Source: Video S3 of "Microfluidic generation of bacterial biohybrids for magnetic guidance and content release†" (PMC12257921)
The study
The authors use droplet microfluidics to make "biohybrids", alginate hydrogel beads (mean diameter 128 µm) crosslinked by calcium. Each holds nickel-based magnetic microparticles and E. coli carrying a lac operon-based circuit that makes GFP when IPTG is added. They test the beads as carriers for bacteria.

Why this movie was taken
It is part of the tests of biohybrid stability over time. It is a single-panel brightfield time-lapse centred on one biohybrid, with parts of others at the edges; there is no fluorescence channel, so GFP is not reported here. Beads contain both bacteria and magnetic particles, but no individual object is labelled in the frames. Beads were resuspended after production in LB medium with 100 mM CaCl2; the medium and any IPTG during this movie are not stated. The printed clock runs from 00:00:00 to 12:00:00 (h:min:s) over 37 frames, so about 20 min apart if evenly spaced. Scale bar 50 µm.

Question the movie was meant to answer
What, if anything, changes in the enclosed bacteria, the gel and its edge over 12 hours, and when and where?

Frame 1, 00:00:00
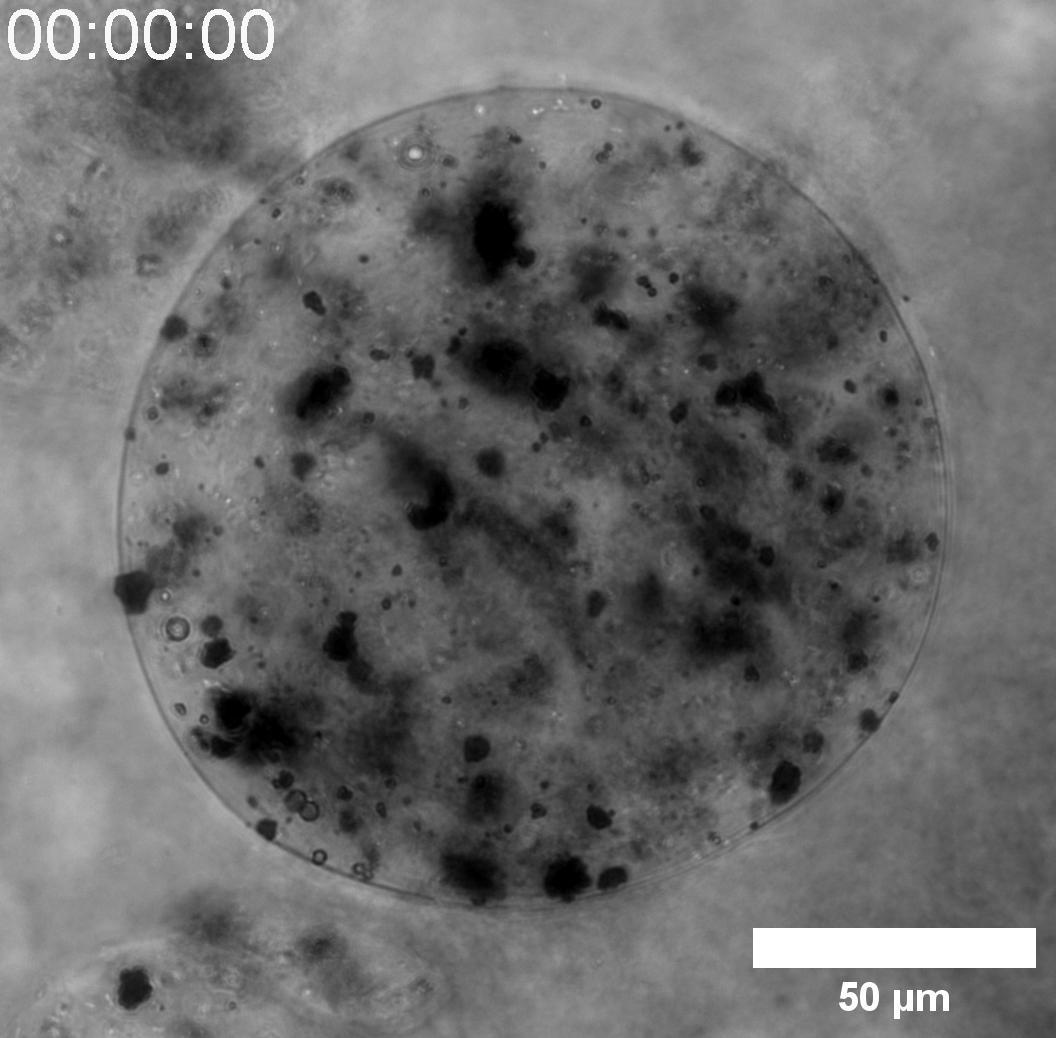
The biohybrid is a calcium-alginate bead in which E. coli and nickel-based particles share one hydrogel. Calcium ions bridge the guluronate stretches of neighbouring alginate chains, giving a mesh whose pores, in alginate gels generally, are nanometres wide: nutrients, oxygen and IPTG diffuse through, whereas a micrometre-sized bacterium is held in place. A trapped cell that divides must therefore push the gel aside, so its daughters usually stay together as a compact clonal microcolony. Growth, if the medium supports it, should be favoured near the rim, where oxygen arrives first, and the crosslinks must resist both that pressure and any loss of calcium. The next 12 hours test which prevails.

At the start the gel is intact: this bead, about 145 µm across, has a smooth, continuous, nearly circular boundary with no crack or bulge. The opaque, irregular clumps spread through it are probably nickel particles and their aggregates, some lying against the edge. The fine, faint specks between them are the size expected of single bacteria or small groups, but brightfield cannot separate these from small particles or gel texture, nor show whether they are alive. A few ringed bodies 3–4 µm across already sit near the left and lower-left rim; before any growth in the gel they are more likely droplets, bubbles or small particles than colonies. The bacteria are otherwise probably still dispersed, before appreciable growth.

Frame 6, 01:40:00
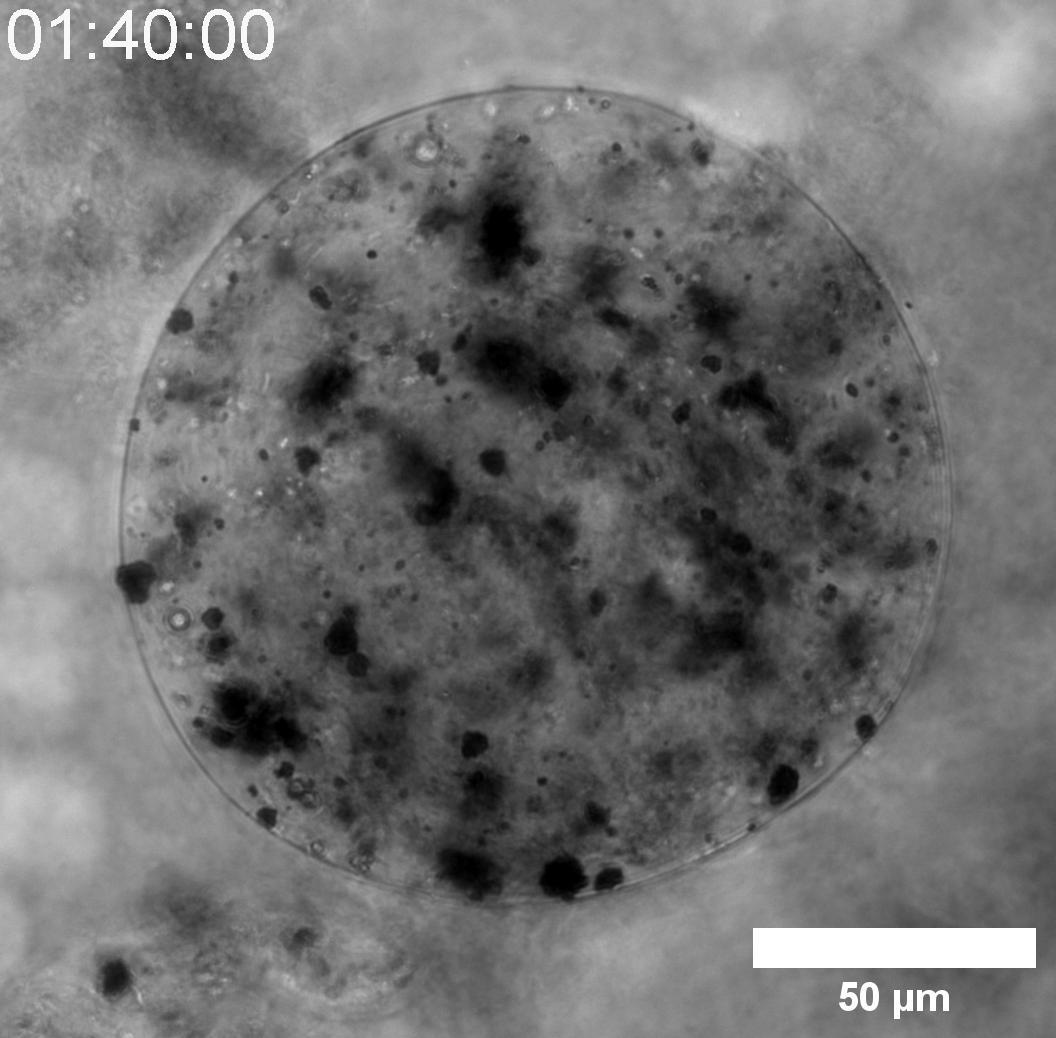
The gel holds its load as one elastic body, and over these 100 minutes neither bacterial growth nor loss of calcium has visibly deformed it. The bead keeps its diameter and smooth rim, and the large clumps keep their spacing while turning together very slightly clockwise. That is the bead rolling as a unit, not particles migrating through the mesh. A gel losing crosslinks would be expected to swell or let its particles settle, so the network is probably still well crosslinked.

Bacterial growth remains unresolved. Small refractile specks are somewhat more evident in places, including among the clumps in the upper and left parts of the bead, and could be cells or the first small groups. However, the rings near the rim also change in sharpness, so a slight shift in focus or tilt could explain this. No compact, enlarging microcolony is clear. The cells may be in lag, dividing slowly, or still too few per site to see; 100 minutes would allow several divisions in warm, rich medium, but temperature and medium are not stated.

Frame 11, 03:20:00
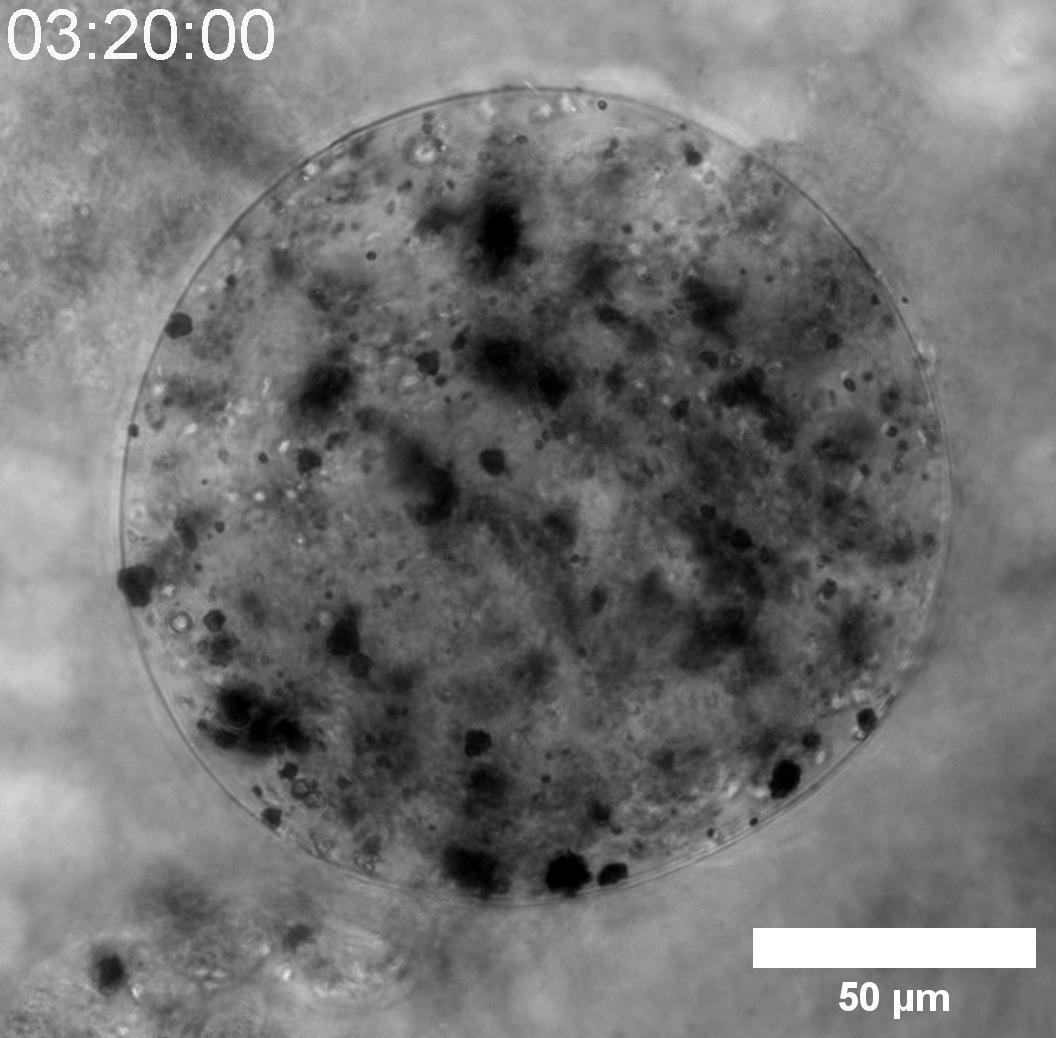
The enclosed bacteria are probably now multiplying in place. Refractile granules, some short and oval like *E. coli*, have become more numerous along the left margin and at two sites just inside the rim, upper right and lower right. Among the lower-right particles, bright bodies under 2 µm wide settle against dark particles: one is faint at 02:20 and plain by 03:00, and each brightens without moving. That steady gain beside fixed landmarks fits trapped daughters accumulating until they scatter enough light to be seen. The upper-right patch is weaker evidence, because it becomes distinct between 02:40 and 03:00 just as the particle clump beside it changes outline, so a slight local tilt probably contributes. The near-rim positions would suit better oxygen supply, but dark clumps obscure the centre, and cells on the bead's upper or lower surface could look the same.

The gel still yields no visible ground: its diameter holds within about half a micrometre. The large clumps turn together counterclockwise by about 0.7°, so the bead again moves as a unit. Any growth pressure is probably being absorbed locally by the mesh.

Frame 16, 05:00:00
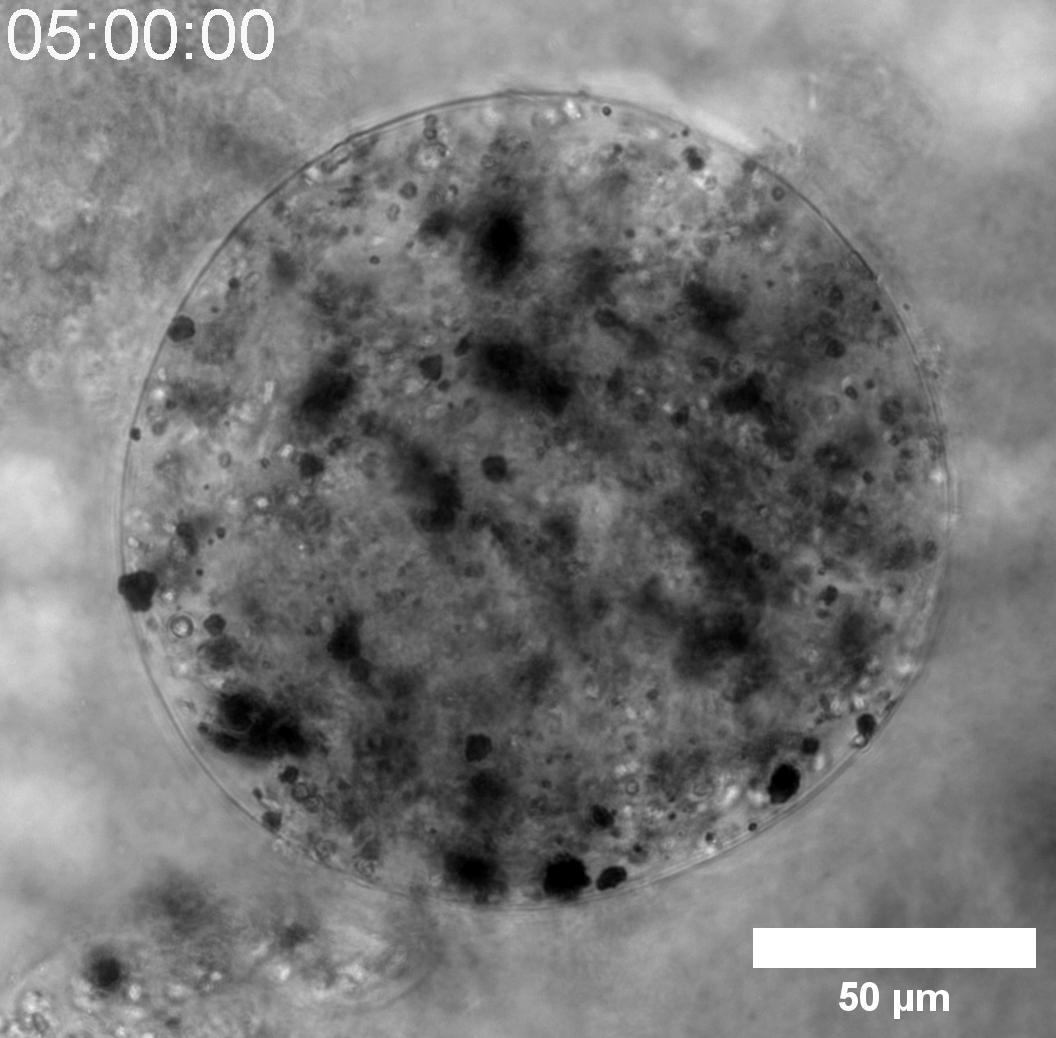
The trapped bacteria are probably turning from scattered cells into microcolonies. Earlier flecks give way to rounded, ringed or bright-centred bodies, roughly 2–4 µm across, in the upper bead, along the right margin and among the lower-right particles. They emerge gradually and stay in place, as expected if daughters are confined where their founder was trapped. The bright body already lodged against a dark particle at the lower-right rim becomes ringed by about 04:00, and others appear along the right edge. The neighbouring bead at lower left gains at the same time: from about 02:40 to 05:00 the area of its bright bodies more than doubles while it barely shifts. Two separately lying gels brightening together point to the shared medium feeding growth rather than to tilt of one bead.

The clearest gains are still near the rim, consistent with better oxygen supply, though opaque clumps hide much of the core. Some large clumps blur or change outline, so slight tilt or focus drift may exaggerate individual bodies.

The gel shows no swelling or break, and its particles keep their arrangement: colonies this small probably deform only the surrounding mesh. No escape through the rim is visible.

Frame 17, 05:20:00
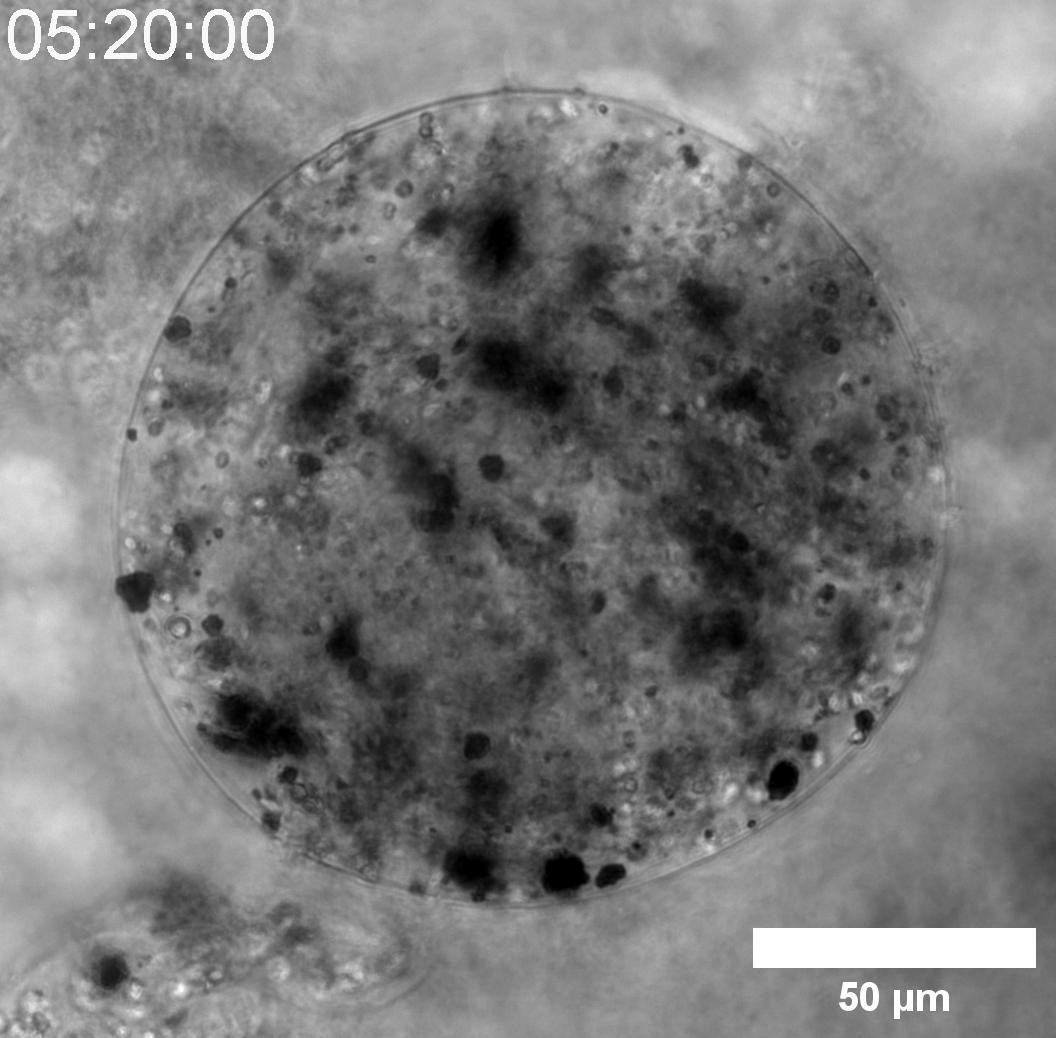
Over these 20 minutes the bacteria add no growth that can be separated from a small shift of the bead. The microcolony-like bodies along the right margin and among the lower-right particles stay in place at about the same size. The upper-right granular patch is slightly more distinct, but at the lower-left rim several ringed bodies fade while the edge sharpens, which points to tilt or focus rather than cell loss. Continued division is still compatible with this: one doubling of a roughly spherical colony widens it by only about a quarter, less than 1 µm here. The clear ringed body near the left rim, about 4 µm wide, is also unchanged, so it need not be a colony.

The gel remains coherent. Its particles move together by about half a micrometre with a slight counterclockwise turn, while the neighbouring bead at lower left shifts a little the other way. The two probably resettle as separate elastic bodies, without visible swelling, rupture or escape.

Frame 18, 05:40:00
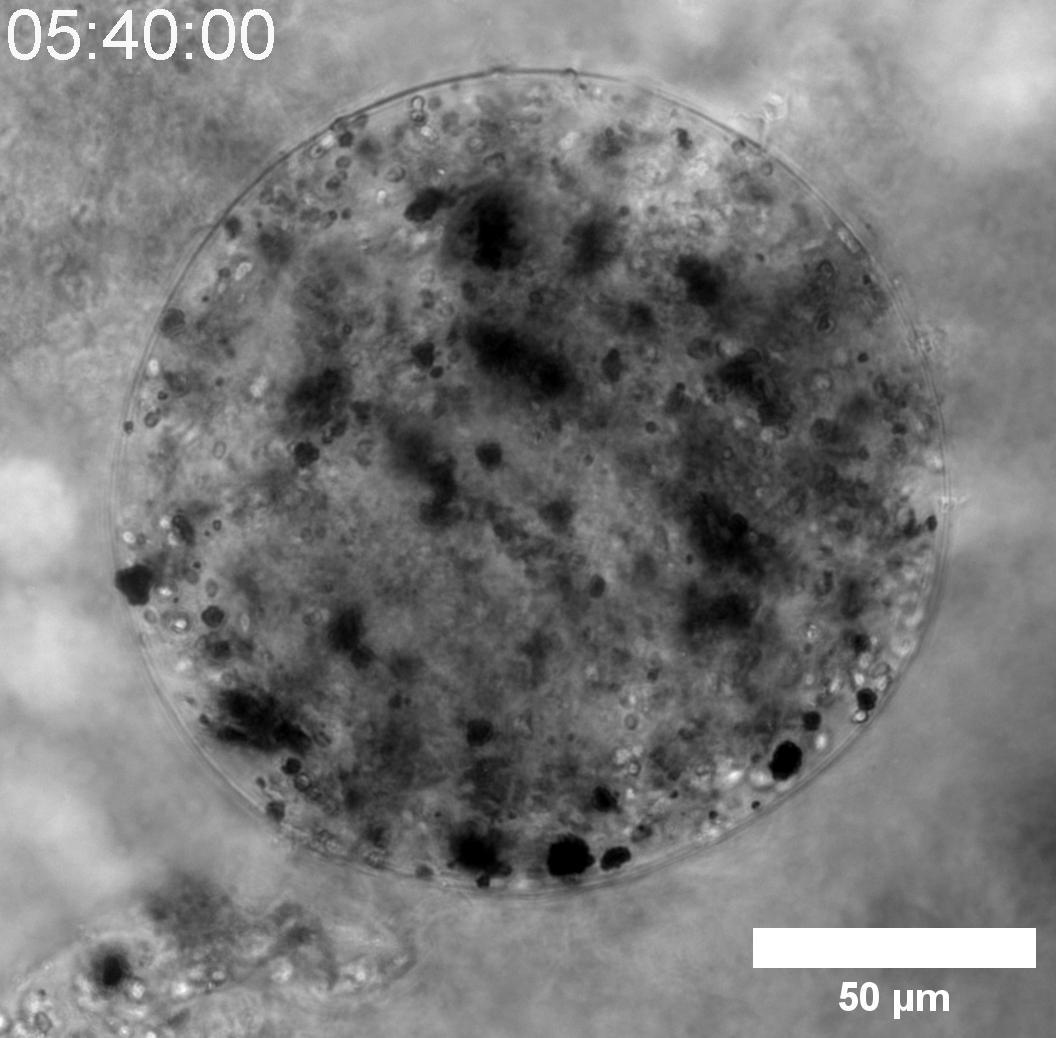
The bead shifts as a whole while its gel keeps its load fixed, and this is the largest movement between neighbouring frames so far described. Its particles move about 2-3 µm away from the lower-left neighbour and turn counterclockwise by roughly 1°, the right side travelling farther than the left. That neighbour scarcely moves, so stage drift cannot explain it. The bead probably resettled or was nudged by flow or contact; bacterial growth is not needed to explain it.

The microcolony-like bodies ride with the particles beside them, including the bright one against the lower-right rim particle, which supports cells embedded in the mesh rather than swimming. Rounded bodies along the lower-right margin look clearer, but an upper clump sharpens too and the left ringed body becomes smaller and brighter. Tilt or focus could therefore account for the gain.

No rupture or clear swelling appears. Faint strands now show outside the upper-right rim; they may be debris or gel threads, and are not evidence of escape.

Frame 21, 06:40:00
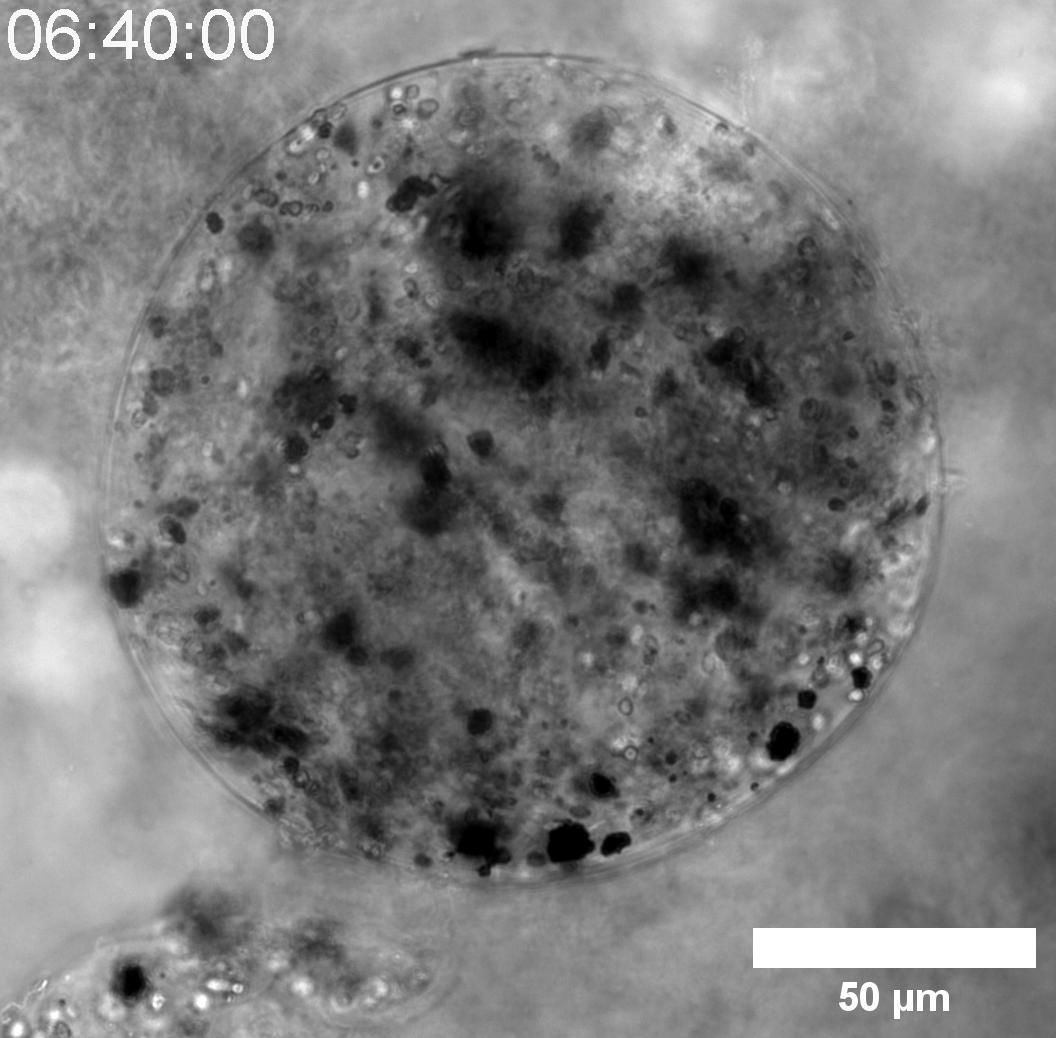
The bead keeps turning as one elastic body while its colonies stay trapped. The particles swing about 1.6° further counterclockwise and travel roughly 1–5 µm depending on position, mostly before 06:20. Central clumps also change outline, so the bead is probably rolling slightly in depth. The lower-left neighbour moves about 4 µm the opposite way, suggesting that flow or contact shifts each bead separately.

More rounded, ringed or bright bodies, about 2–4 µm across, appear near the upper-left rim and between the clumps, while those beside the lower-right particles persist. Continued microcolony growth fits, but the largest apparent gain lies where the roll changed the view most. It therefore cannot be read as a burst of division.

The gel keeps a continuous rim, so growth has not visibly overcome the crosslinks. Its outline reads about 1 µm wider than at 05:40, which slight swelling or the roll of a not quite round bead could give. The faint strands outside the right and upper-right rim travel with it, and the upper-right one springs from a fixed point on the rim and now stands outward. They are probably attached threads rather than floating debris, of gel or of cells; they still do not show bacterial escape.

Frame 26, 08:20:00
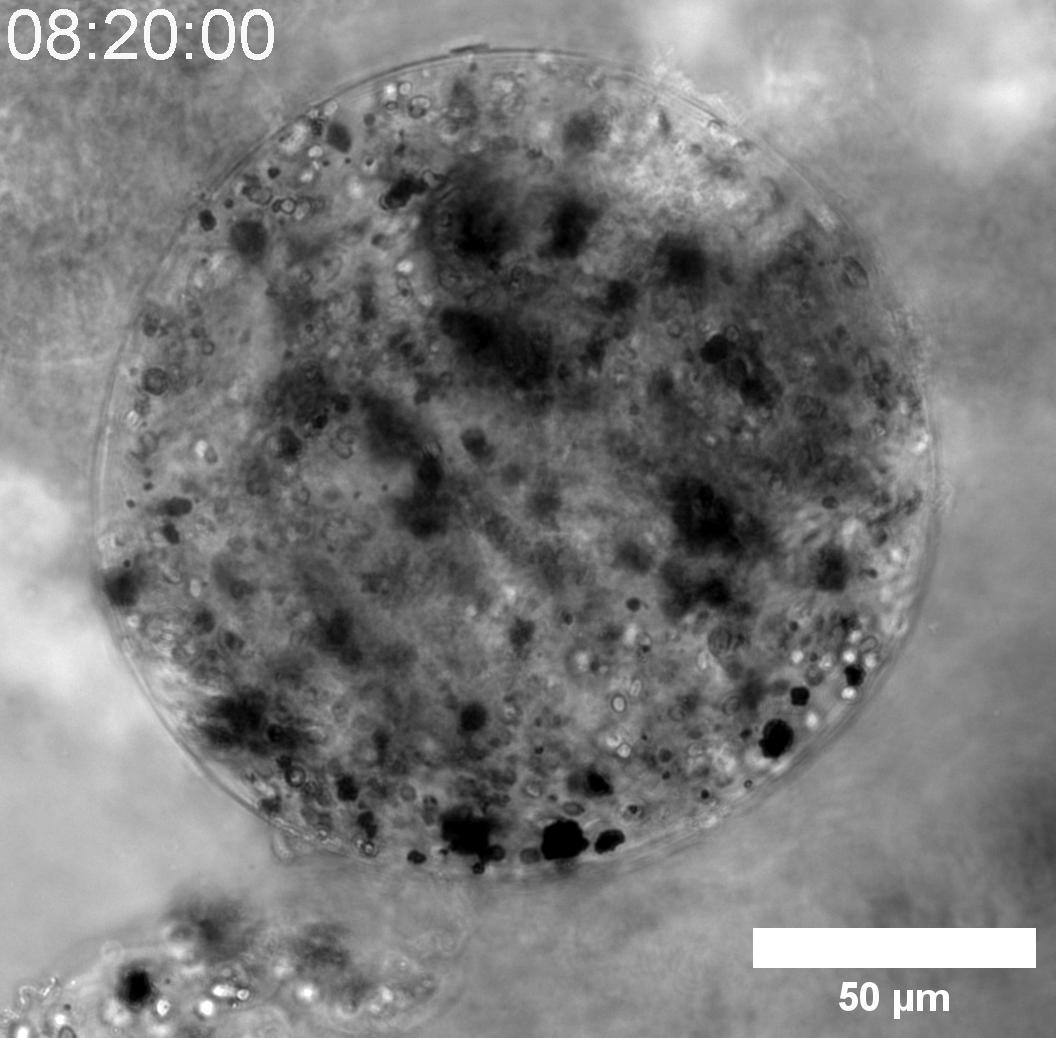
The gel edge now shows its first local irregularities. A small blister about 5–8 µm wide rises at the lower-left rim: barely hinted at in the earlier frame, distinct by 07:20, and reaching a micrometre or two farther out by 08:20. A second, fainter dome begins on the lower right edge, standing roughly 3 µm proud by 08:20. Microcolonies just under the surface could be pushing out weak patches of alginate, since bodies about 2–4 µm across crowd the gel beside the lower-left blister. However, several of those bodies sharpen by 07:20 while a nearby deeper clump blurs, so a slight roll may have brought an existing defect into view. No cells are seen leaving.

Bright, rounded bodies among the lower-right particles stay in place with little further gain, and those in the lower-left neighbour also level off after about 07:00, so growth is probably slowing. The crosslinked network still holds overall: the particles shift together by only about 1 µm, with almost no turning in plane, and the outline widens by under 1 µm.

The strand tethered at the upper-right rim lengthens to roughly 15–20 µm by 07:40, then folds back and lies along the rim as a granular fringe by 08:20. Its free end swings while its base stays fixed, which fits an attached thread of alginate or a chain or filament of bacteria; brightfield cannot say which.

